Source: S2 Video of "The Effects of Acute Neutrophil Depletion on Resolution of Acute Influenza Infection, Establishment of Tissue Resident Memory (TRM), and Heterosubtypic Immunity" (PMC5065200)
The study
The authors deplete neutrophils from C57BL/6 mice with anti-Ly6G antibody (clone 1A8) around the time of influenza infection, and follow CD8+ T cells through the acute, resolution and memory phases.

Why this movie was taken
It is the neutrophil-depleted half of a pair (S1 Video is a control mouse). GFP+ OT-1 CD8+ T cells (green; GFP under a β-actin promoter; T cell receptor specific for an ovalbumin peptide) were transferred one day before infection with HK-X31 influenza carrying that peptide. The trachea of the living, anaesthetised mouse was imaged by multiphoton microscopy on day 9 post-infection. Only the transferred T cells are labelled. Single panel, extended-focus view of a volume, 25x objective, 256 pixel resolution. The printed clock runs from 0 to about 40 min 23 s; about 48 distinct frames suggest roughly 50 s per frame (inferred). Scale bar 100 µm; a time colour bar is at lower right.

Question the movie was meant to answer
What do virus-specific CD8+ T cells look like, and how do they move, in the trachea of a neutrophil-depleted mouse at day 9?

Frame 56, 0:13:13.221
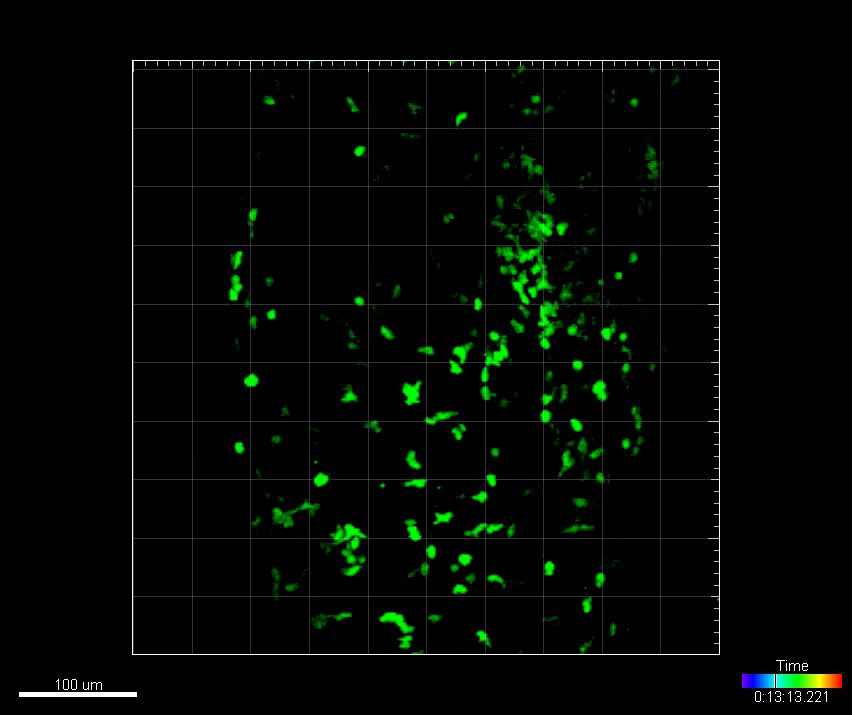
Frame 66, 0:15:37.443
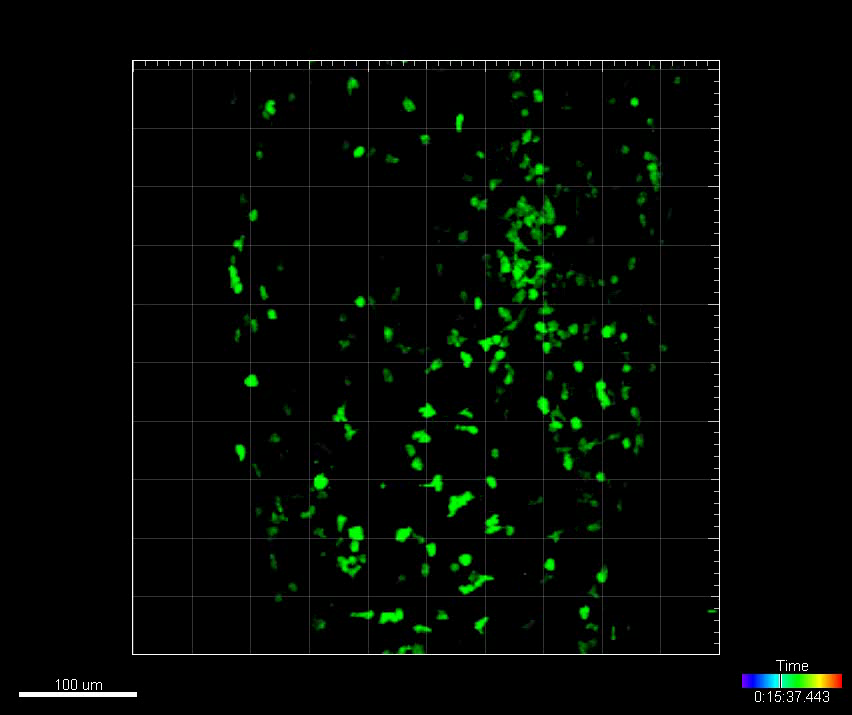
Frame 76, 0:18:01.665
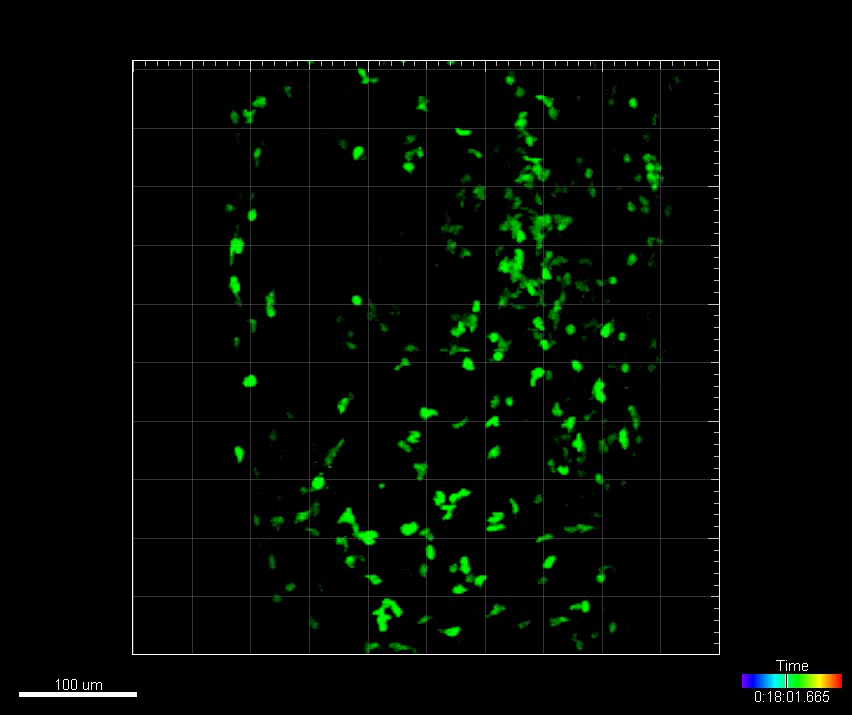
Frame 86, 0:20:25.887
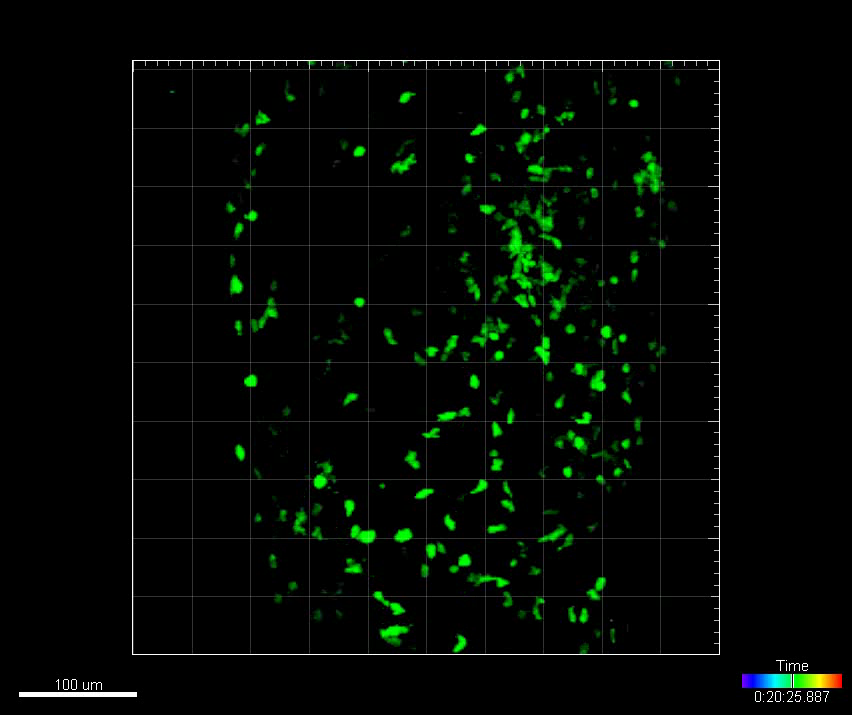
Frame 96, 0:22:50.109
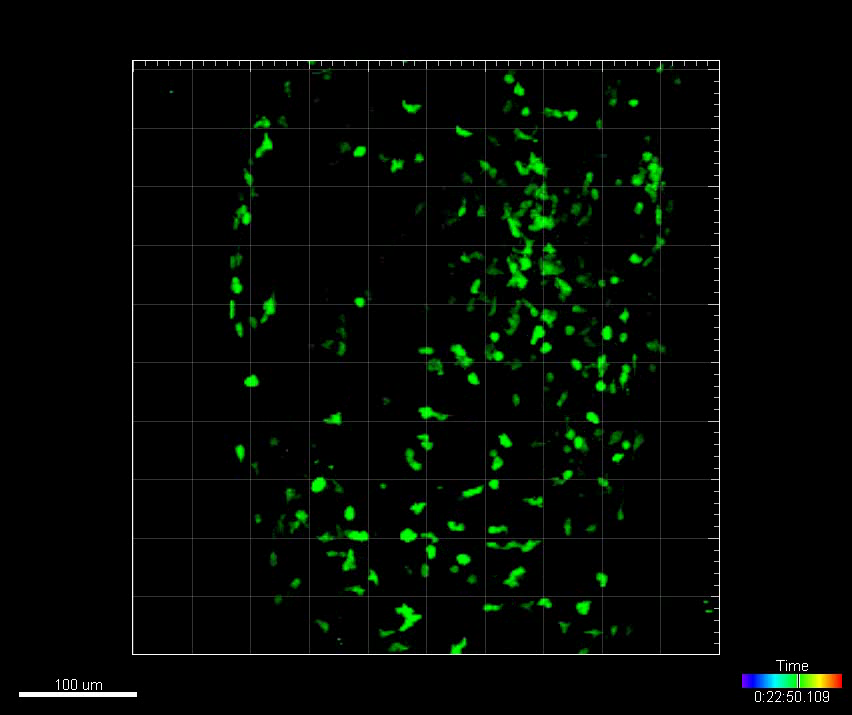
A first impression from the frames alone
CD8+ T cells twice form a ring around a small dark core at nearly the same place, about 22 minutes apart. Frames: at about 12:30 (frame 53) cells in the crowd border a dark hole. At about 34:37 (frame 145) a tighter, clearer ring surrounds a hole of roughly one cell diameter or less. By eye the two holes lie within about 10-15 µm of each other. Each ring is gone or filled by the next distinct views. Known: effector CD8+ T cells can gather around an infected or antigen-presenting cell, and glands or small vessels can also exclude them. Inference: an unlabelled fixed object, such as a presenting cell, macrophage, gland duct or vessel cross-section, may be surrounded intermittently. The notes mention only one brief gap. Chance packing in a projected crowd is the main alternative, and the first ring falls during the depth shift.

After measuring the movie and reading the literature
Two T-cell rings, probably chance crowd gaps
Two ring-shaped gaps do appear almost in the same place in a crowd of virus-specific T cells 22 minutes apart, but they differ in size, last one volume each, and are 2 of 31 such gaps in one movie, so they give no good evidence that the cells surround a hidden object, though they do not rule one out.

Virus-specific CD8+ T cells may gather round a cell that shows them antigen, so a ring returning to one spot would hint at a hidden partner. Two tests that would settle this cannot be run: whether the ring cells share a depth, and what lies in the hole. Only a projection of one mouse with one label is available.

What is seen: both rings are there, in 2 of 34 volumes of about 72 s, 21.6 minutes apart. Their centres lie about 6 µm apart, and fixed cells elsewhere show no common drift that would undo this. The first reader's description is accurate.

The holes do not look like one object. The first is large and empty, its dim rim about 10 µm from the centre; the second is small, bright-rimmed at about 5 µm and not fully dark. T-cell signal covers the spot just before each ring. Ring 1 falls while the crowd loses half its brightness, probably through a depth change.

Frequency is the main argument. The detector that finds both rings finds 31 enclosed gaps in 21 volumes. Random placement of these by cell density gives at least one well-separated pair within 7 µm in over 99% of runs, and as many gaps at the noted spot in 6-23%. Textures matched to each volume give 41 gaps and 16 pairs against 31 and 16 observed, and match the spot count in 32% of runs.

Some results go the other way. Among only the five large round gaps, the one coincident pair has a chance probability of 5-22%, and three close pairs among twelve large gaps 4-12%. Gaps overall repeat in place more than random placement predicts, most strongly 21 µm away from the reported spot. Independently scattered cells leave only 5-7 gaps. Clumping would explain these, but they leave chance likely, not proven. Planting eight rings shifts the spot count clearly and two hardly, so two real events cannot be excluded.

The control movie has eight gaps in 49 volumes, three of them nearly in one place, so recurrence is not special to depletion.

The source paper reports cell shape and speed; Fig 2B shows a dense patch, and I found no mention of rings. CD8+ T cells associating with dendritic cells in influenza lung and clustering round infected hepatocytes are known.

Inference: chance gaps in a projected crowd, about 70%; a repeatedly encircled fixed cell, under 10%; mechanism untested.

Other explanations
1) One fixed unlabelled presenting cell or macrophage surrounded intermittently (about 8%). For: 6 µm coincidence, and borderline results (a)-(c) above. Against: hole areas differ more than two-fold, each ring lasts one volume, GFP covers the spot between. Not excluded: cells passing above it would hide it in projection. Untested: no label for any partner. 2) Gland duct or vessel cross-section (about 3%). It should be dark repeatedly; the spot is dark in 57% of volumes against a core median of 62%, and it fills with GFP. 3) Depth shift or brightness loss opening a gap (about 7% as the main cause, contributory for ring 1). Crowd signal falls from 1149 to 547 between volumes 8 and 12, the whole field by about 30%, and ring 1 lies in that fall; signal is steady at ring 2. 4) Two unrelated short-lived target contacts, or one or two cells curled into a C (about 12%). Ring 2 is about 20 µm across, the size of one to three cells; not testable in projection.

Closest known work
Nearest: PMC3606384 (opened by keyword): eGFP CD8+ T cells in close association with clusters of labelled dendritic cells in influenza lung on day 6, and less confined to them by days 10-14. Same virus type and cell class; differs in organ and in having the partner labelled. PMC5028057 (opened by keyword): same group's trachea imaging; T-cell speed and confinement depend on antigen, speed rises on day 9, and the antigen-bearing cells were not identified; no rings in the passages read. PMC6764016 (opened by keyword): CD8+ T cells clustering around malaria-infected hepatocytes, counted within 40 µm of a visible parasite; other organ, labelled target. PMC3063765 (abstract opening only): myeloid swarms round dendritic cells at Listeria foci. Left as new: only a possible repeat encirclement of one spot in the trachea, which is not shown here.

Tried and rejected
A check (larger null run) returned no output and was replaced by checks. The cell scramble suggested an excess of gaps (31 against 5-8); the texture null gave 41, so the size of any excess depends on the null. The texture null makes unbroken web-like fields and may overproduce gaps; the scramble breaks up touching cells and may underproduce them. The busiest gap spot (7 volumes, centre x531 y218) was looked at in a check and is not the reported place; it is usually bright with cells, so it marks crowding rather than a standing hole. Earlier wording that every real number was ordinary is withdrawn after a check.

